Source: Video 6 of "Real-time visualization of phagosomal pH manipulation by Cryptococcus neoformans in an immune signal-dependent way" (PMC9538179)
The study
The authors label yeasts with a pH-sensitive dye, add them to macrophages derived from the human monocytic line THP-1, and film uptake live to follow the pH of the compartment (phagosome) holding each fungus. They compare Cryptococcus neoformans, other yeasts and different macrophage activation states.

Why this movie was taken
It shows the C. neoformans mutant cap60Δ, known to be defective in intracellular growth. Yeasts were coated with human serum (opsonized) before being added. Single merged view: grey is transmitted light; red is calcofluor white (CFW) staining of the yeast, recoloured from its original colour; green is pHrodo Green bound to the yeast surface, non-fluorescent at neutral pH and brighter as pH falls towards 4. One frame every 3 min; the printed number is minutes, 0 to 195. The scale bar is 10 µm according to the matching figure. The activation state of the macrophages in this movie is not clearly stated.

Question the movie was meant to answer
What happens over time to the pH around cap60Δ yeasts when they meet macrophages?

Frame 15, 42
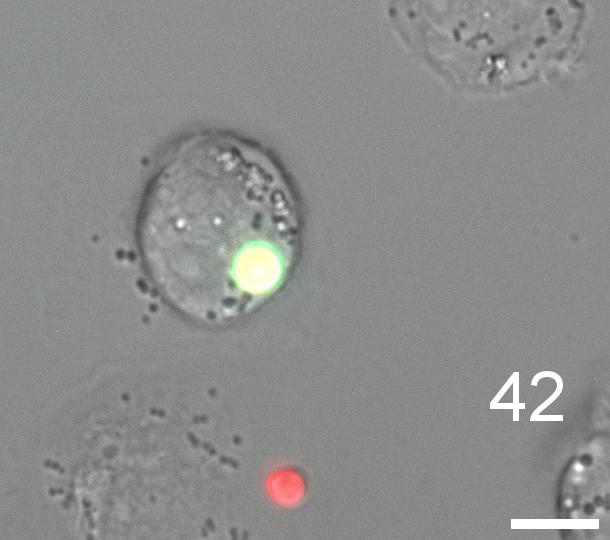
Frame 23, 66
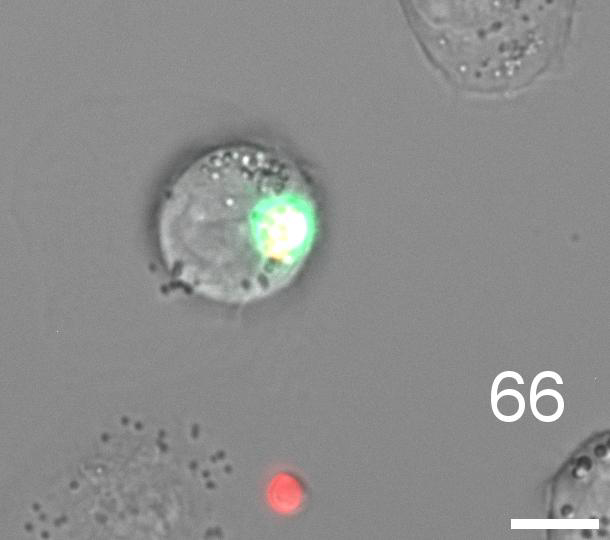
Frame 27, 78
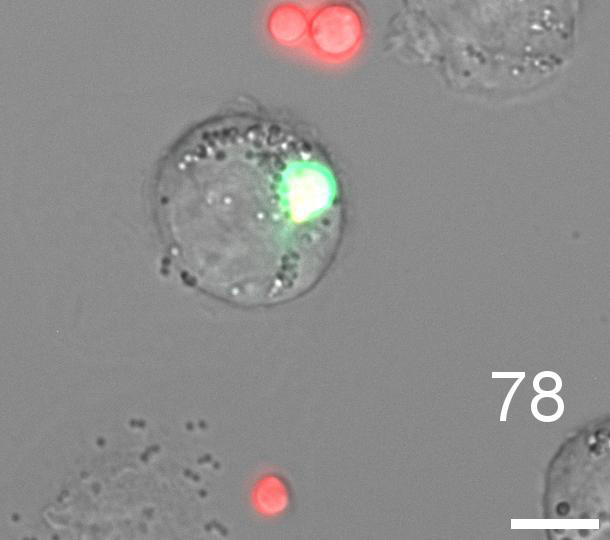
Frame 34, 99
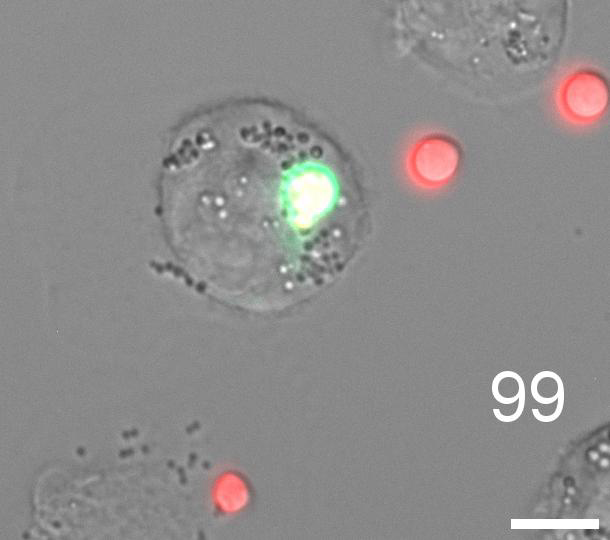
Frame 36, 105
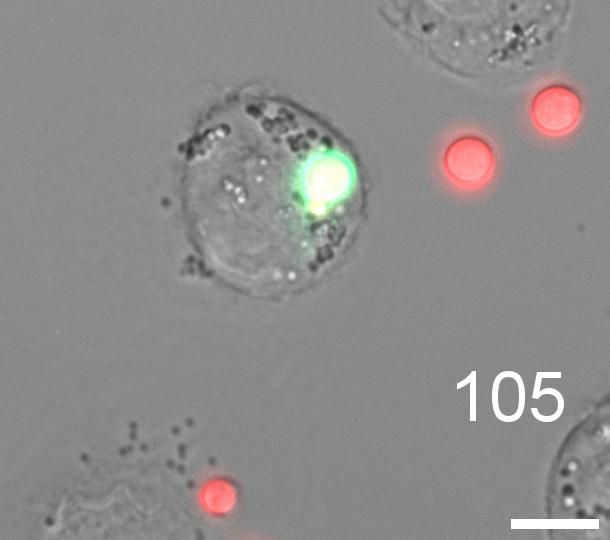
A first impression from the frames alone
The acidic phagosome orbits the cell centre in one net direction, nearly half a turn. Seen: the phagosome starts on the side facing the lower macrophage (42 min). It passes the flank by 66-78 min, the side facing the upper macrophage by about 150-162 min, and lies beyond that at 183-195 min. By rough estimate from the contact sheets this is about 150-170 degrees in one net sense, in two runs (about 42-78 and 144-195 min) with a plateau between. Granule clusters shift the same way early on, while stranded outer granules stay on their side. The notes recorded separate small shifts but not the net orbit. Established: dynein and microtubules can rotate nuclei and surrounding cytoplasm in adherent cells. Inference: the thick body's contents may rotate as a unit inside an anchored skirt. Random wandering or reshaping of the body around a stationary phagosome could also give this in one cell.

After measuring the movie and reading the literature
Swallowed yeast moves partway around one macrophage
In one of six filmed macrophages, a swallowed yeast moved between a third and nearly half of the way around the cell in one net direction over about two and a half hours; why it moved, and whether the cell contents turned with it, is untested.

Tests that the mechanism needs come first, because they could not be run: there is no nuclear or cytoskeletal label, no inhibitor, no fixed mark for drift, and one cell. The central landmarks were not tracked through the second run. Cause is therefore untested.

What is seen is a real displacement in 1 of 6 movies. After uptake the acidifying cap60 yeast sits at the lower right of its macrophage and ends at the upper left. About the segmented outline it turns from -57 to +113 degrees between 36 and 195 min, counter-clockwise on screen, in two runs with about an hour's plateau. About a hand-marked nucleus the turn is about 112 degrees, range 83-141. "Nearly half a turn" is thus the upper end.

Is there a directional drive? Shuffling single steps rarely gives such a turn (p about 0.001), but with 10-frame blocks it does about one time in ten. Two runs in one cell cannot settle it.

Do the contents turn together? The evidence is mixed. Granule bands slide the same way, but their summed rotation depends on frame lag (64-109 degrees), disagrees in the second run and could be helped by the moving mask. The yeast's bud ends up pointing the opposite way, yet turns largely at other times than the orbit and is often unresolved. Central bright dots moved 20-35 degrees the same way around the first run, then reversed by about 50 while the yeast stayed put. Rotation as one unit throughout is disfavoured; slippage of an outer layer is possible but not shown.

The second run coincides with a large protrusion forming and being withdrawn, although the yeast also shifts relative to the marked nucleus. Ordinary repositioning during movement and reshaping is the simplest reading.

Other movies speak against generality. Phagosomes in movies 1 and 5 hardly turn; the rod in movie 7 turns slightly clockwise, then about 40-50 degrees the other way; the pair in movie 2 swings by roughly a quarter turn by eye; movie 3 could not be measured but shows no large orbit.

The source paper prints stills of the displacement in Figure 1F without comment in the passages searched. The nearest opened paper reports sustained chiral circulation in Caco-2 cells; macrophage phagosome transport and rotation are known. What is left is one example, of modest interest.

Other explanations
(1) A peripheral organelle layer slipping round a centre that does not turn: about 13%. For: granule bands move with the sense of the yeast; by 144 min the dots' net turn is slightly clockwise. Against: the dots did turn CCW by 20-35 deg around run 1, close to the yeast's +37 about the nucleus; run 2 dots untested; granule lags disagree in run 2.
(2) Whole contents rotating as a unit inside an anchored skirt (first reader): about 5%. For: run 1 dots, granules and yeast all move CCW. Against: the dots reverse by about 50 deg during the plateau while the yeast stays, and the bud turns out of step with the orbit. Weakened, not excluded for run 1.
(3) Intrinsic chiral cytoplasmic flow: about 5%. For: movies 2 and 7 end with a CCW turn. Against: movies 1 and 5 nearly still, movie 7 first turns clockwise, viewing orientation unknown, about an hour's plateau.
(4) Artefact creating the turn itself: about 2%. Translation cannot move the yeast about the nucleus, and saturation cannot shift its centre by tens of pixels. Drift was not independently corrected; origin choice does change the size.

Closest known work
Nearest: PMC12387757 (opened, passages). Isolated Caco-2 cells show clockwise nuclear rotation at about 50 deg/h with cytoplasm circulating the same way, and debris on the actomyosin ring moving about three times faster than the nucleus. Same: objects circulating round a cell at a similar order of speed (here about 45-65 deg/h averaged). Differs: epithelial, sustained for hours in many cells, nucleus turns, migratory cells excluded. 
PMC9512794 (opened, passages): macrophage phagosomes with 1 um cargo translate and rotate by microtubule-based transport, abolished by nocodazole. 
PMC5719076 (opened, passages): large phagosomes persistently transported to the nucleus, dynein enriched on the nuclear side. 
PMC10942803 (not opened, abstract): CCW-biased myoblasts. 
Left as new: only the example of a large yeast phagosome shifting 110-170 deg round one macrophage; seven literature searches found no equal, which is not proof of absence.

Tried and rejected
Corrected on rechecking: the first draft said the central dots did not turn CCW in run 1; a check shows they did by 20-35 deg, so the claim of slippage around a still centre was lowered. 
Automatic bud angles flip or lose coherence in many frames; only frames agreeing with the red-channel montage were used. Frame 60 segmentation merged with a free yeast and its centre was interpolated. The fixed-speck drift search found no usable mark. A check returned no output; rerun as a check, where movie 3 and late movie 2 masks were wrong and their angles discarded. Pair-axis tracking failed in movies 2, 3 and 5. A shared handedness was considered and rejected as underpowered. Nucleus positions were marked by hand, not by a label.

